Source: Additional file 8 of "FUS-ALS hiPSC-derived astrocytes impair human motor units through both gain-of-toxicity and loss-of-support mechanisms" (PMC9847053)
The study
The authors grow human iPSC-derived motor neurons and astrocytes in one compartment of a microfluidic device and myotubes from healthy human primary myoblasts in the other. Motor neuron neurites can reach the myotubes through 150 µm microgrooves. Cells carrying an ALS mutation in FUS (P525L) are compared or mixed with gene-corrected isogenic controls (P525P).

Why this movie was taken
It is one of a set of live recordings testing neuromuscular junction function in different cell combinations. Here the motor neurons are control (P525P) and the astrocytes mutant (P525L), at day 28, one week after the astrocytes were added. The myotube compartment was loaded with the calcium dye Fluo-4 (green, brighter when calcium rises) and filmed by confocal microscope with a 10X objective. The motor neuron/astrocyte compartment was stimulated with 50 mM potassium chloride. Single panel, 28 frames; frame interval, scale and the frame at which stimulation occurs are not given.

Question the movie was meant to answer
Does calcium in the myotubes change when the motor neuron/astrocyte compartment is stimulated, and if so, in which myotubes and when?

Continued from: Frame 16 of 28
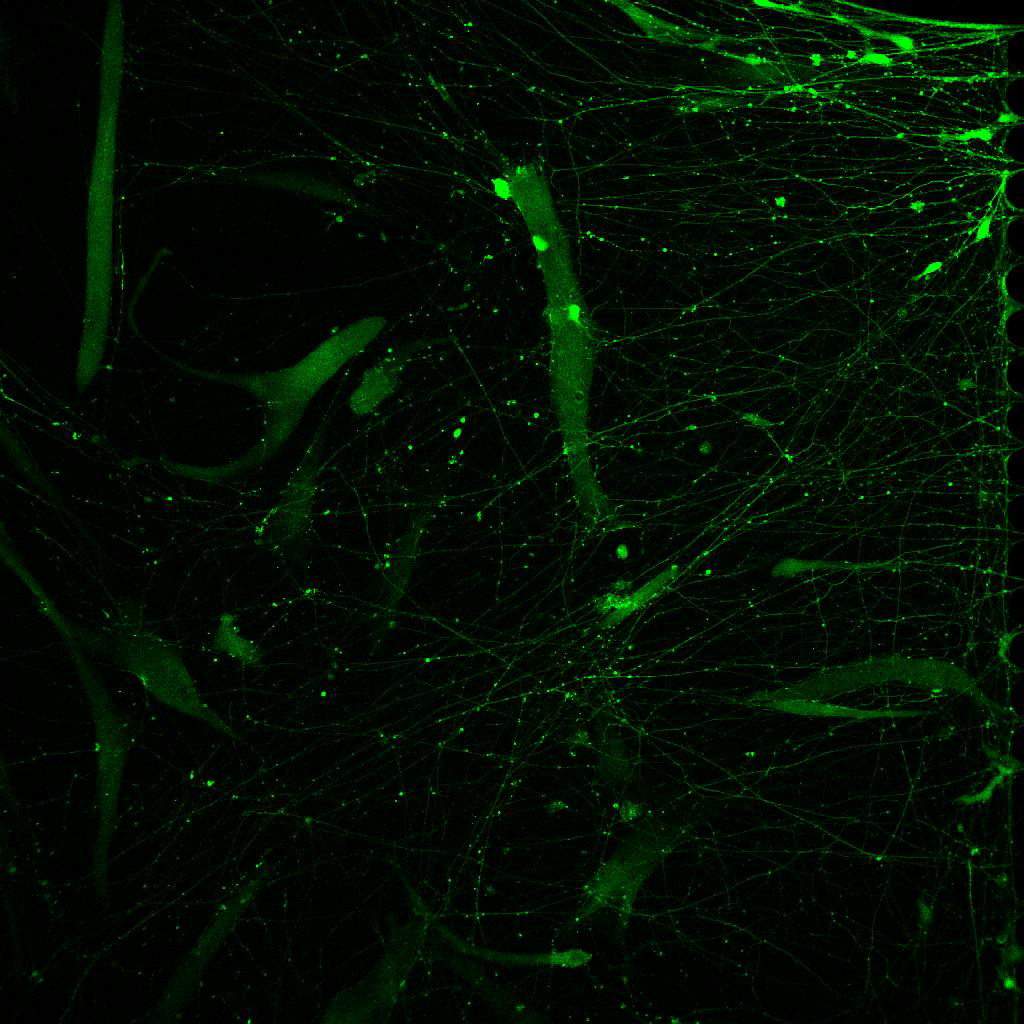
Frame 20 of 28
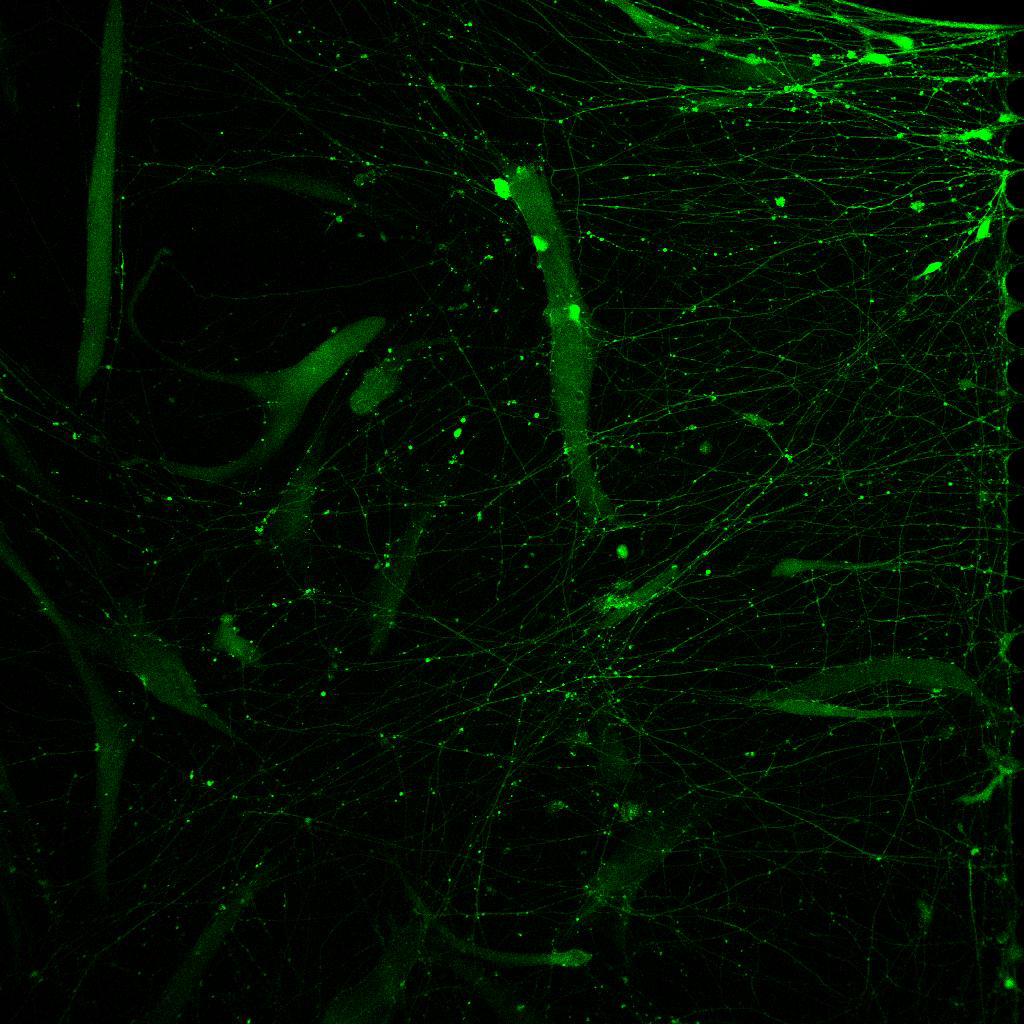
A third myotube now releases calcium: a second slender one, lying beside the lower part of the long central myotube, between it and the irregular cell. Its tapering lower end brightens abruptly at frame 18, peaks at frame 19 about 50% above frame 17, and is starting to fall at frame 20, with a weaker rise spreading toward its other end. The neurites that cross it keep their place and brightness, so local sarcoplasmic reticulum release explains the change better than movement into focus. This is not the slender myotube that was active earlier, which stays at rest.

The irregular cell gives another one-frame flash at frame 18, about 25% brighter. The spindle-shaped cell's rise is over by frame 17, so it lasted a single frame, while the broad myotube decays slowly, having lost most of its extra signal by frame 20. The axon-like process at the far edge fades in step, also over several frames. The long central, branched and curved myotubes still show no rise or wave. Several cells are therefore able to raise their calcium, but they do so one after another rather than together, as spontaneous release or scattered synaptic input would.

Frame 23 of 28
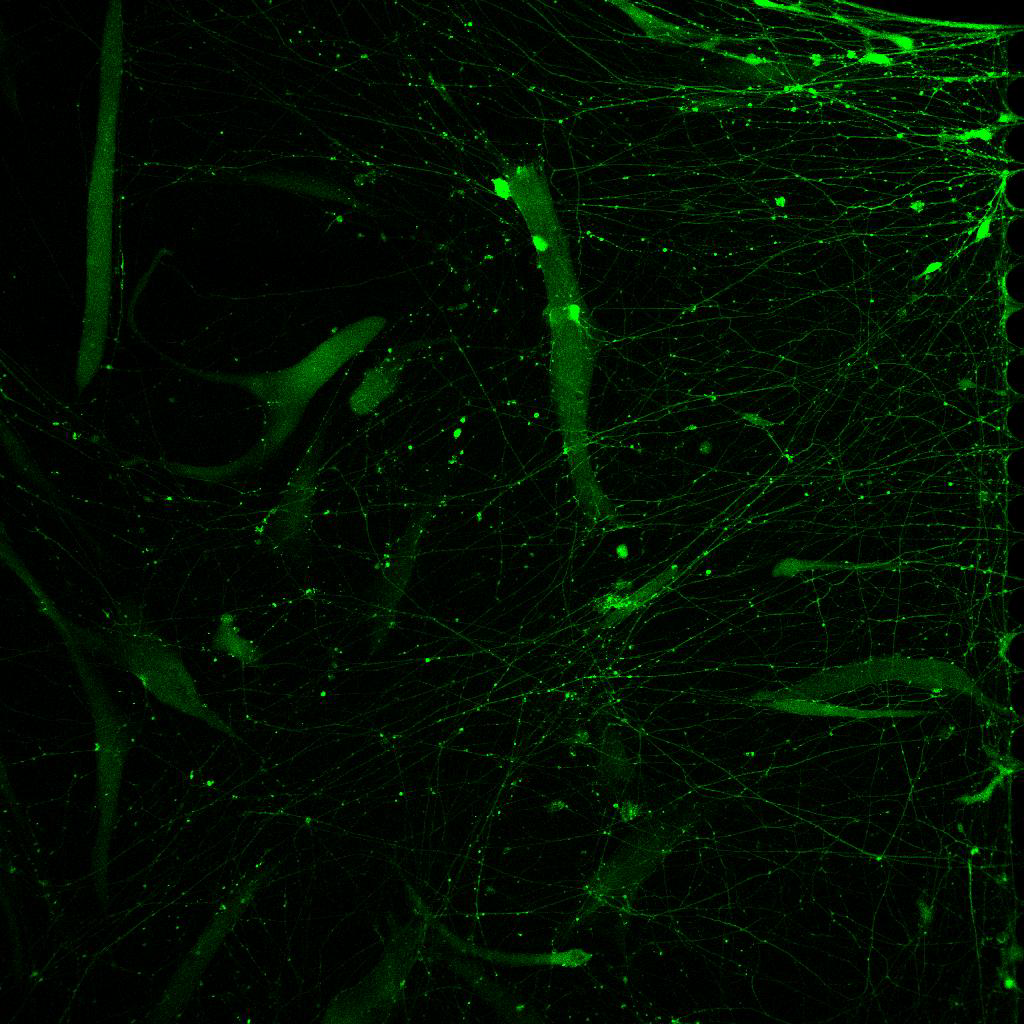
The calcium rise in the lower slender myotube is being cleared. Fluo-4 at its tapering end declines frame by frame from 20 to 23 and returns most of the way to its level before frame 18, a slow fall after an abrupt onset, as SERCA pumping would give. No other myotube starts a release of its own in this interval.

At frame 23 the curved pair beside the grooves brightens by about 15%. The neurites over it, the haze between cells and unrelated cell bodies on that side brighten by a similar or larger amount in the same frame, and the pair holds its brightness relative to its surroundings. A focal tilt explains this better than depolarisation by leaked potassium or a synaptic response, and for the same reason the clearer neurites are not evidence of presynaptic calcium entry. The broad myotube's small brightening at frame 23 belongs to the same shift, so its release at frame 14 has not been repeated. The long central and branched myotubes carry no wave.

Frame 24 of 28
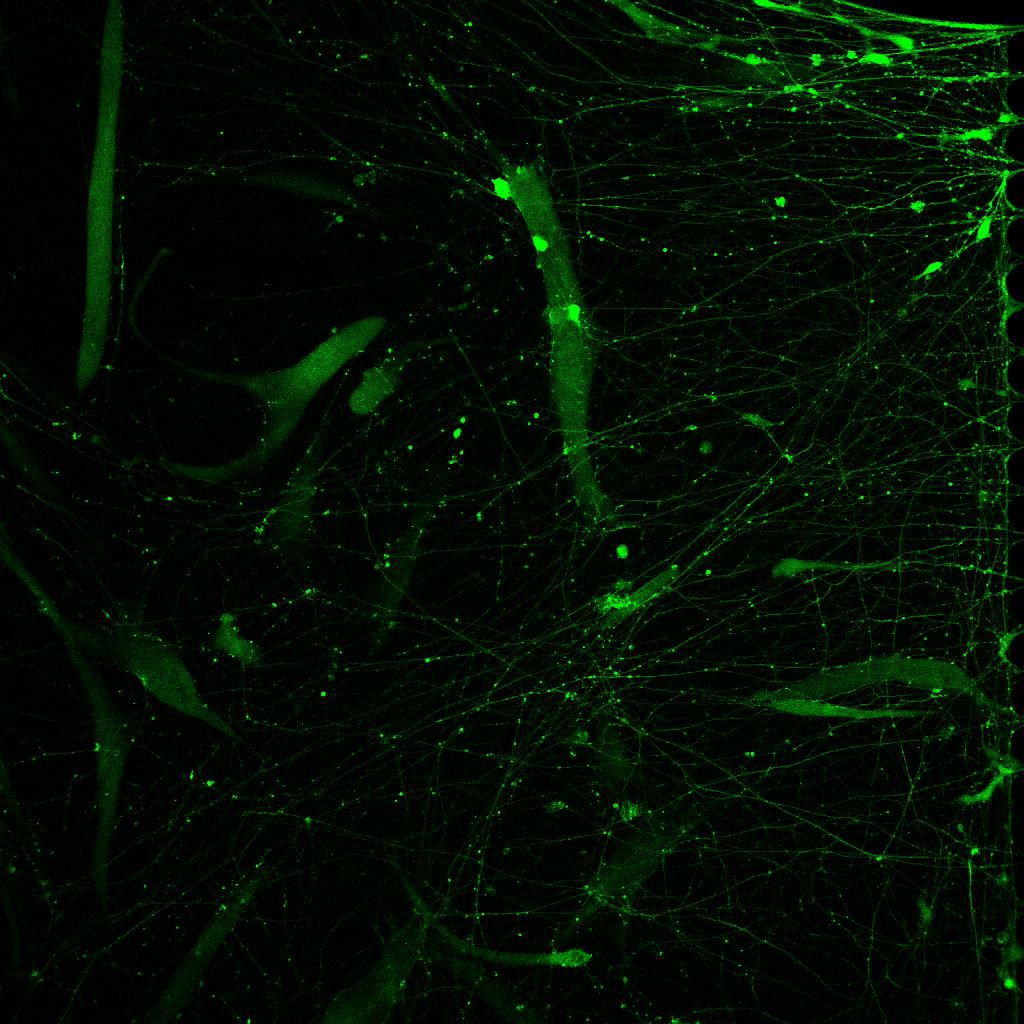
No myotube starts a new calcium rise in frame 24. The lower slender myotube goes on declining toward rest, so its release is nearly cleared. The long central, branched, straight and curved myotubes all become a few per cent brighter together, as do cell bodies that are not myotubes, while fine neurites toward the top of the field become slightly fainter. A synaptic response would be unlikely to change so many unconnected cells by the same small amount, evenly along their length; a continuing focal tilt would, with thick cells on one side gaining and thin neurites on the other losing signal.

The curved pair's rise from frame 23 therefore continues, but with its surroundings rather than as a response of its own. The irregular cell and the broad myotube hold steady after their earlier transients, showing no further release. The clearer neurites around the curved pair and the fainter ones between the branched and central myotubes need no change in axonal calcium. With few frames left and no stimulus mark, individual small or faint cells have shown calcium rises, but none can be tied to depolarisation of the neurons.

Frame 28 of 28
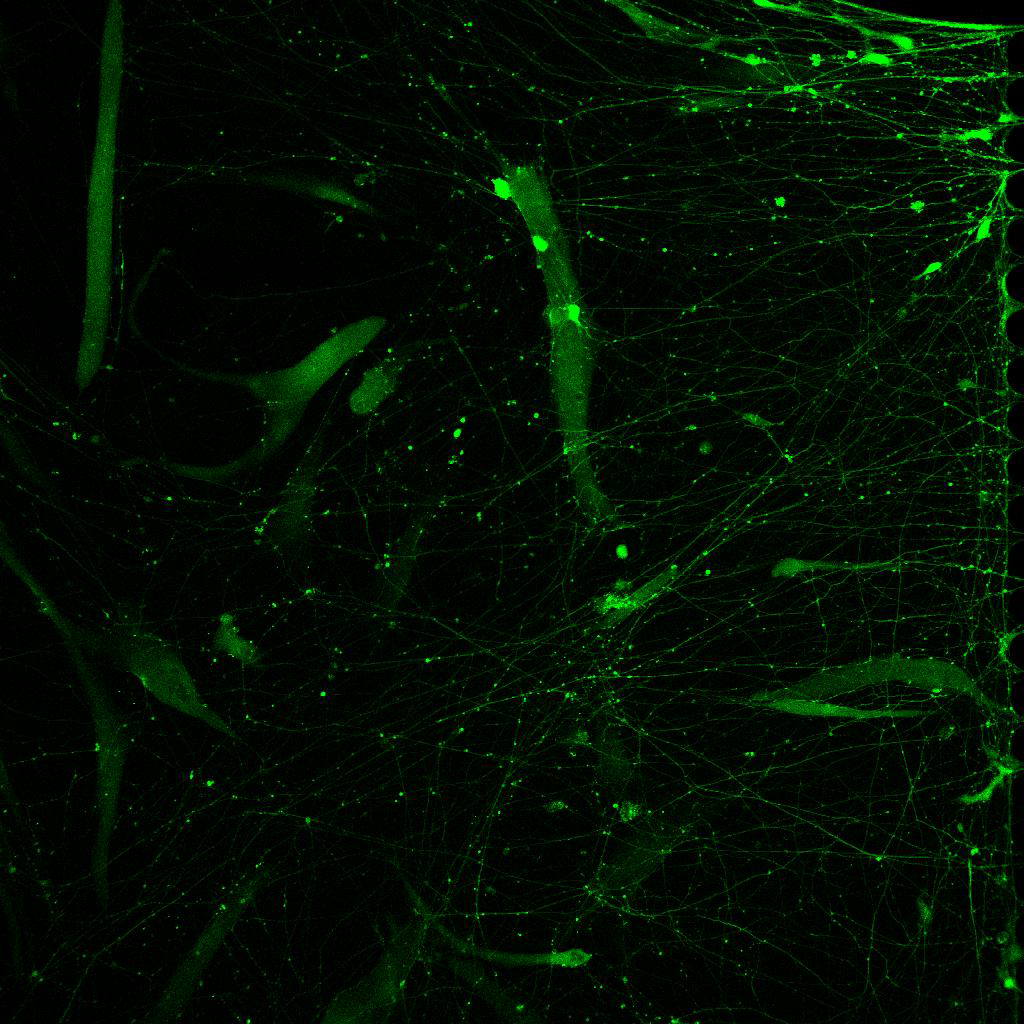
The upper slender myotube fires again in the last frame. At frame 28 its end facing the central myotube almost doubles in Fluo-4 signal, at the same site where its rise began at frame 4, while its middle segment stays dark. A repeat from the same spot, after more than twenty frames at rest and with its crossing neurites unmoved, points to a fixed trigger zone. That could be a synaptic contact or an intrinsically leaky release site, and the recording ends before any spread can be seen. The lower slender myotube has returned to rest and the broad myotube stays near its level of a few frames earlier.

Across the movie, then, a few small or faint myotubes release calcium locally, one after another, while the long central, branched, straight and curved ones show no wave or rise beyond the shared focal drift, although neurites cross many of them. Spontaneous release fits this scattered timing; sparse synaptic input is also possible. Weak transmission, unresponsive large myotubes, brief transients missed between frames, or a stimulus outside the recording would all explain their silence. Mutant astrocytes impairing the junction is one possible cause, but this recording alone cannot show it.

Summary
At a working human neuromuscular junction, a depolarised motor neuron releases acetylcholine, the myotube membrane depolarises, and the sarcoplasmic reticulum releases calcium, which Fluo-4 reports. Here the neurons are corrected and their astrocytes carry mutant FUS. Beaded processes, probably motor axons, cross many myotubes, yet the long central, branched, straight and curved groove-side myotubes show no calcium wave through frame 28. Their slow dimming and brightening is shared with neurites and haze, a focal tilt.

Small or faint cells do release calcium, each at its own time. The upper slender myotube, fading in its middle at frame 1, doubles its signal at the end facing the central myotube at frames 4–6; the rise then appears further along at frames 7–8 and decays by about 14. The same end fires again at 28. The broad myotube beyond the central one's lower end rises at 13, peaks at 14–15 about 60% up and decays over several frames. A second, lower slender myotube rises at 18, peaks at 19 and fades. The irregular cell flashes at 4, 6, 9 and 18, and the spindle-shaped cell at 16. Crossing neurites stay in place throughout, so calcium release, perhaps with slight contraction, fits better than a focal shift.

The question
Partly. Calcium changes in three faint myotubes, the upper slender (frames 4–8 and 28), the broad (13–20) and the lower slender (18–23), and briefly in two smaller cells. The large myotubes, including the curved pair nearest the neurons, show no clear response, so neither widespread transmission nor leaked potassium is apparent. None of the rises can be tied to potassium chloride, because its timing is unmarked, activity is under way from the first frames and onsets are scattered. In the companion recordings of control neurons, alone or with control astrocytes, responding myotubes are quiet at first and one or two roughly double at frames 9–10; in the myotube positive control many cells rise together at frames 10–11. No such clustered onset occurs here. This fits weak transmission, but one field cannot say whether mutant astrocytes, immature junctions, unresponsive muscle or a mistimed stimulus is responsible.

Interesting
First, in the upper slender myotube raised calcium appears at one end and then further along, away from the grooves, and the same end fires again after a long rest. A fixed trigger zone with a slow or saltatory wave is likely; moderate confidence that it is calcium release, low that it is synaptic. Spontaneous calcium activity is reported in stem-cell-derived myotubes without neurons (PMC13759529), although primary human myotubes grown without neurons typically do not contract spontaneously (PMC7909653). Repeating the recording with tubocurarine, which should block transmission but spare intrinsic release, would separate the two.

Second, the broad myotube's rise begins where neurites gather and stays at that end. This could mark a functional contact; low confidence, since crossing is not synapsing. Staining the same cell for bungarotoxin-labelled receptors and synaptic vesicle protein would test it.

Third, a single neurite far from the grooves nearly doubles its signal at frame 11, peaks at 13–14 and fades by about 20, while its neighbours do not change. Axonal calcium entry is likely; moderate confidence. It precedes the broad myotube's rise by two frames but lies far from it, so a link is only a guess. A neuron-specific calcium indicator with a marked stimulus, with and without tetrodotoxin, would show whether axons fire before muscle responds.

